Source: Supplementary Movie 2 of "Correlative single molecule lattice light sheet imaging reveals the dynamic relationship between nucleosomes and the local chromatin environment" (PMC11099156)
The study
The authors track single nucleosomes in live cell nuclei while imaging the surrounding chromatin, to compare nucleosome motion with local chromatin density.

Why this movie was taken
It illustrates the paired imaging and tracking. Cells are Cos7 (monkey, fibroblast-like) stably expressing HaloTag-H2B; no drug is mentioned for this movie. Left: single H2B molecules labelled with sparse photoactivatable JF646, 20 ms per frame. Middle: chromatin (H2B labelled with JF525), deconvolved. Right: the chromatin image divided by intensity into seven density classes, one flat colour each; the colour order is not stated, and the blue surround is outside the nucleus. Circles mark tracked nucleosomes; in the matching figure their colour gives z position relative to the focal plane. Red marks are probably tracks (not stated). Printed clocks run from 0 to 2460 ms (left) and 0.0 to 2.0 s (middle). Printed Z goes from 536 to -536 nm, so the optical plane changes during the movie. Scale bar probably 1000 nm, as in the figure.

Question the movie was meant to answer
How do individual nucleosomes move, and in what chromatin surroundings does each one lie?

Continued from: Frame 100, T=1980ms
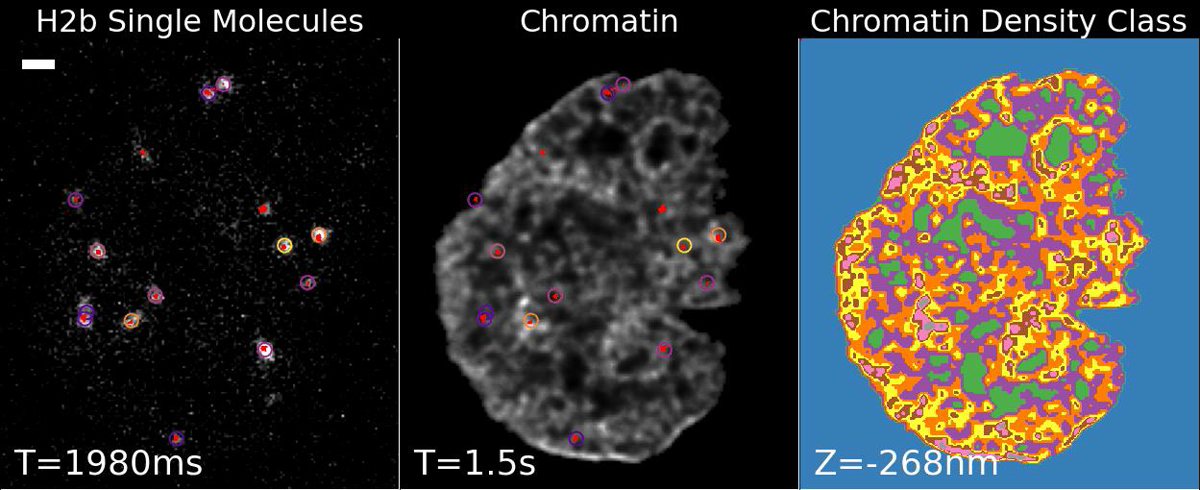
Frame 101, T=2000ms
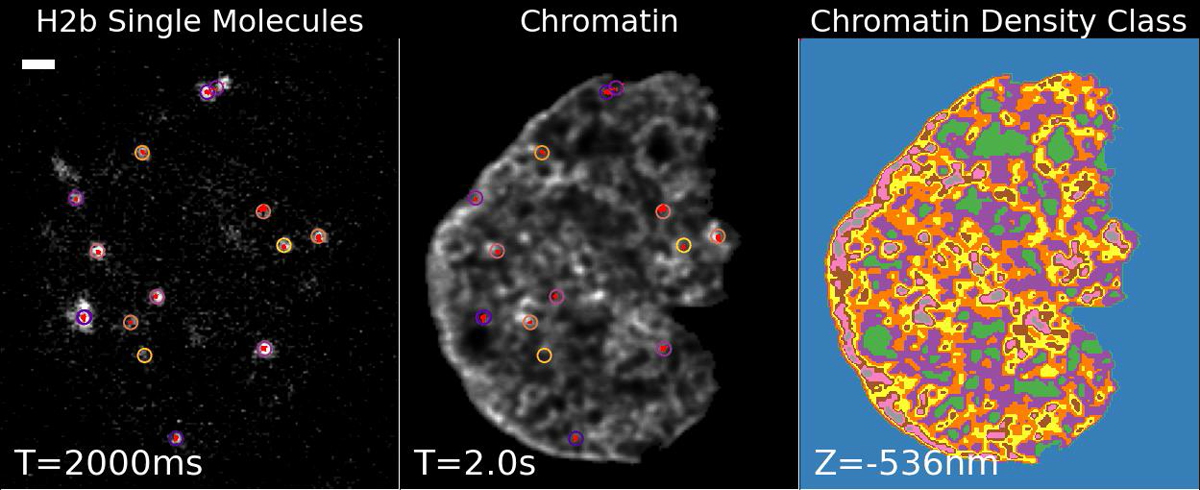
The nucleus is now sampled at the last plane of the series, where dense chromatin forms a nearly continuous band along the left edge, probably lamina-associated heterochromatin seen where the wall slants. The nuclear outline lies about 0.3-0.5 µm further out there, so the left-edge nucleosome, just outside the previous outline, now sits on this band; its density class therefore depends on matching its depth to the right plane. The notched-side edge, by contrast, is no denser than the interior in this plane. The clump left of centre shrinks to compact foci, and a dark cavity appears beneath the bright left-side molecule, mostly reflecting depth rather than half a second of motion.

Most nucleosomes hold position within roughly 100 nm. Two that had lost their marks are marked again on their old tracks, while one beside the notch drops out. The right-hand mark of the upper-edge pair moves about 200 nm inward, but signal remains at its old site, favouring a misfit of overlapping molecules. A stretched haze lies about half a micrometre outside the upper-left outline, perhaps non-nuclear H2B or a defocused molecule.

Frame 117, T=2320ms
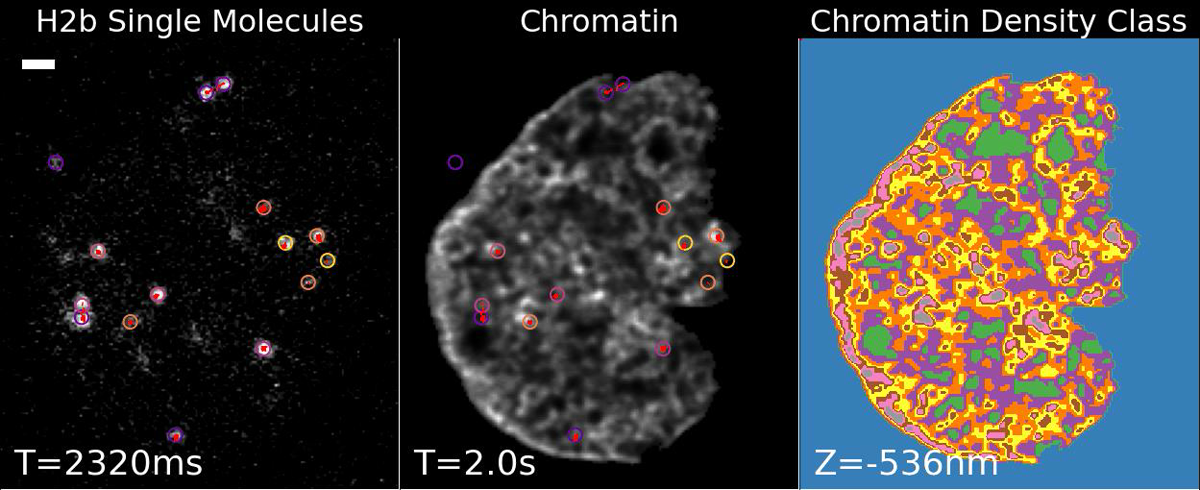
Bound nucleosomes remain tethered, while close neighbours again blur the tracking. A very bright molecule appears by 2100 ms about 0.6 µm from the nucleosome on the clump left of centre and is gone by 2180 ms. That nucleosome goes unmarked meanwhile but is back on its old track at 2180 ms, so the newcomer was probably a separate molecule, photoactivated and then bleached or blinked.

The left-side signal separates into two spots, marked roughly 400 nm apart at 2320 ms, and the upper-edge pair is again marked at its two sites. Both support overlapping neighbours rather than long jumps. In the central nucleus, a faint signal is marked on and off at one site from 2020 ms, so it is probably a bound nucleosome near the detection limit.

The nucleosome on the dense left-edge band dims by 2220 ms and is unmarked from 2240 ms, as defocus could explain. The upper-left one, still bright at 2260 ms, is gone by 2300 ms, favouring bleaching or blinking. A faint localisation beyond the nuclear outline may be non-nuclear or defocused H2B. The chromatin map remains its 2.0 s image.

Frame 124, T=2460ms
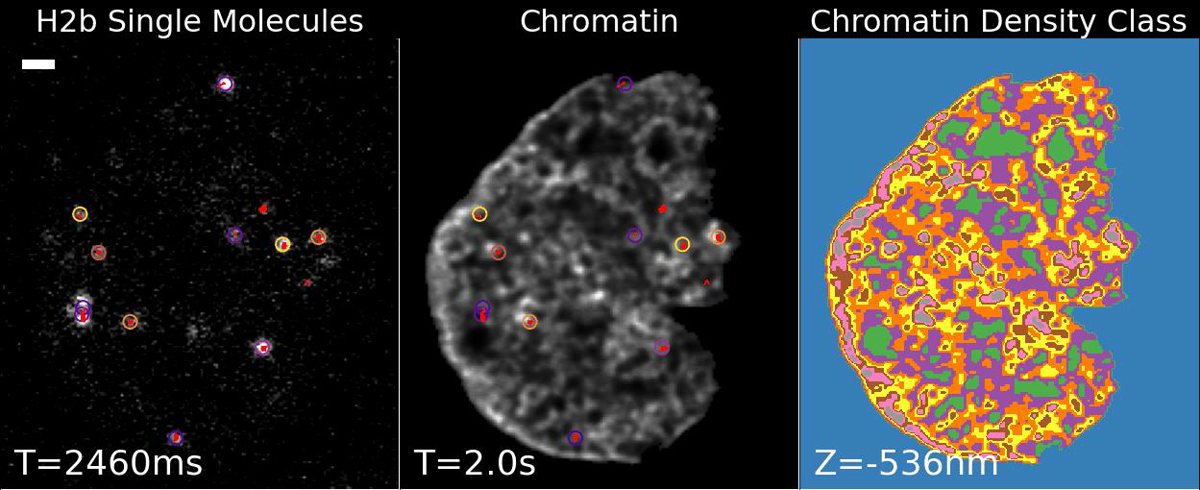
Bound nucleosomes finish the movie still tethered, most ending within about 100 nm of their 2320 ms positions. They include one on a compact focus left of centre and others in sparser chromatin. No density effect is evident by eye; testing for one needs displacements pooled from many tracks, matched in depth.

The faint central signal keeps its site from 2340 to 2460 ms, with gaps in marking, within about 100 nm of where it was marked from 2020 ms. It is therefore better read as a bound, probably defocused nucleosome than as mobile H2B that has just settled. Its depth marking has changed since the earlier detections, so two molecules at nearly one site, or an unreliable depth fit, remain possible.

In the upper-edge pair, the left molecule dims by 2400 ms and is gone by 2420 ms, while its partner stays bright and in place, again supporting two separate molecules. The bright molecule about a micrometre from the compact focus is still marked at 2360 ms and gone by 2380 ms, so bleaching or blinking is likely. A newly marked molecule holds its place at the dense left edge from 2400 ms. The chromatin map remains its 2.0 s image.

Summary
In this interphase Cos7 nucleus, DNA wrapped around H2B-containing octamers forms a chromatin fibre that both moves and restrains its nucleosomes. From 0 to 2460 ms, most tracked nucleosomes jittered within about 100-200 nm without sustained travel or shared drift, consistent with thermal and probably ATP-dependent forces acting on a tether. For nine long tracks, root-mean-square displacement rose only from about 40-65 nm over 20 ms to about 50-105 nm over 800 ms. Several on the notched side kept their sites for most of the movie, some with detection gaps. Abrupt losses, as at 440, 1320 and 1400 ms, suggest bleaching or blinking; others fit defocus. Fast, hazy signals near 280-320, 520-540, 900 and 1880-1940 ms may be unbound H2B.

Compact foci, intermediate chromatin and H2B-poor cavities, probably including nucleoli, coexisted throughout. The chromatin map changed at 500, 1000, 1500 and 2000 ms, each time 268 nm further along z, and many nucleosomes brightened or dimmed in step. Cavities shrank or broke up and a dense left-edge band became prominent by 2000 ms, mostly reflecting depth, so chromatin remodelling over time cannot be read from these changes.

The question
The movie answers partly. It shows how nucleosomes move: they fluctuate locally, typically by about 40 nm per 20 ms, with occasional shifts of about 150 nm over one to three exposures that include localisation error (0-60 and 1500 ms). It places them in varied surroundings, including a compact focus left of centre, sparser chromatin and the nuclear edge (1980 and 2460 ms). Nucleosomes in both dense and sparse settings stayed confined. Across 25 nucleosomes, step size showed no clear dependence on local density and followed spot brightness more closely, as expected if localisation error dominates. The movie cannot exclude a density effect: tracks are few, some overlap, the chromatin map refreshes only every 0.5 s, a nucleosome's depth may differ from the displayed plane, and the depth marking of dim spots can switch at one site. Pooled displacements, matched in depth and brightness, are needed.

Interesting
1. Hazy H2B signals stretched or shifted by up to 1-2 µm (280-320, 900, 1720 and 1880-1940 ms). They could be unbound histone sampling chromatin. In other single-nucleosome imaging, at 50 ms per frame, free histones moved too fast to track as dots [PMC6504897]. In the paper's companion movie of free HaloTag-NLS, only about 40% of marks have a mark within 200 nm one frame later, against 85% here, so free protein does look far more mobile. Confidence is low to moderate, since defocused molecules could mimic this. Shorter exposures and fixed cells would test it.

2. A deep notch, roughly 2 µm, persists through all five planes, spanning about 1.1 µm. It could be a groove pressed in by cytoskeleton or the centrosome region. Its presence is fairly certain, its cause a guess. Labelling lamin, microtubules and centrosomes, then depolymerising actin or microtubules, would test it.

3. The dense rim changes sides with depth. At 0 s it is stronger on the notched side than on the left; by 2.0 s the left rim is nearly twice as bright as the interior and the notched side no brighter than it. The outline also moves almost 1 µm to one side over 1.1 µm of z while the interior stays in register. An oblique cut through the curved surface of a flattened nucleus probably explains this better than one-sided lamina association, with moderate confidence. Lamin B1 and H3K9me2 labelling, measured perpendicular to the envelope in full volumes, would separate these.

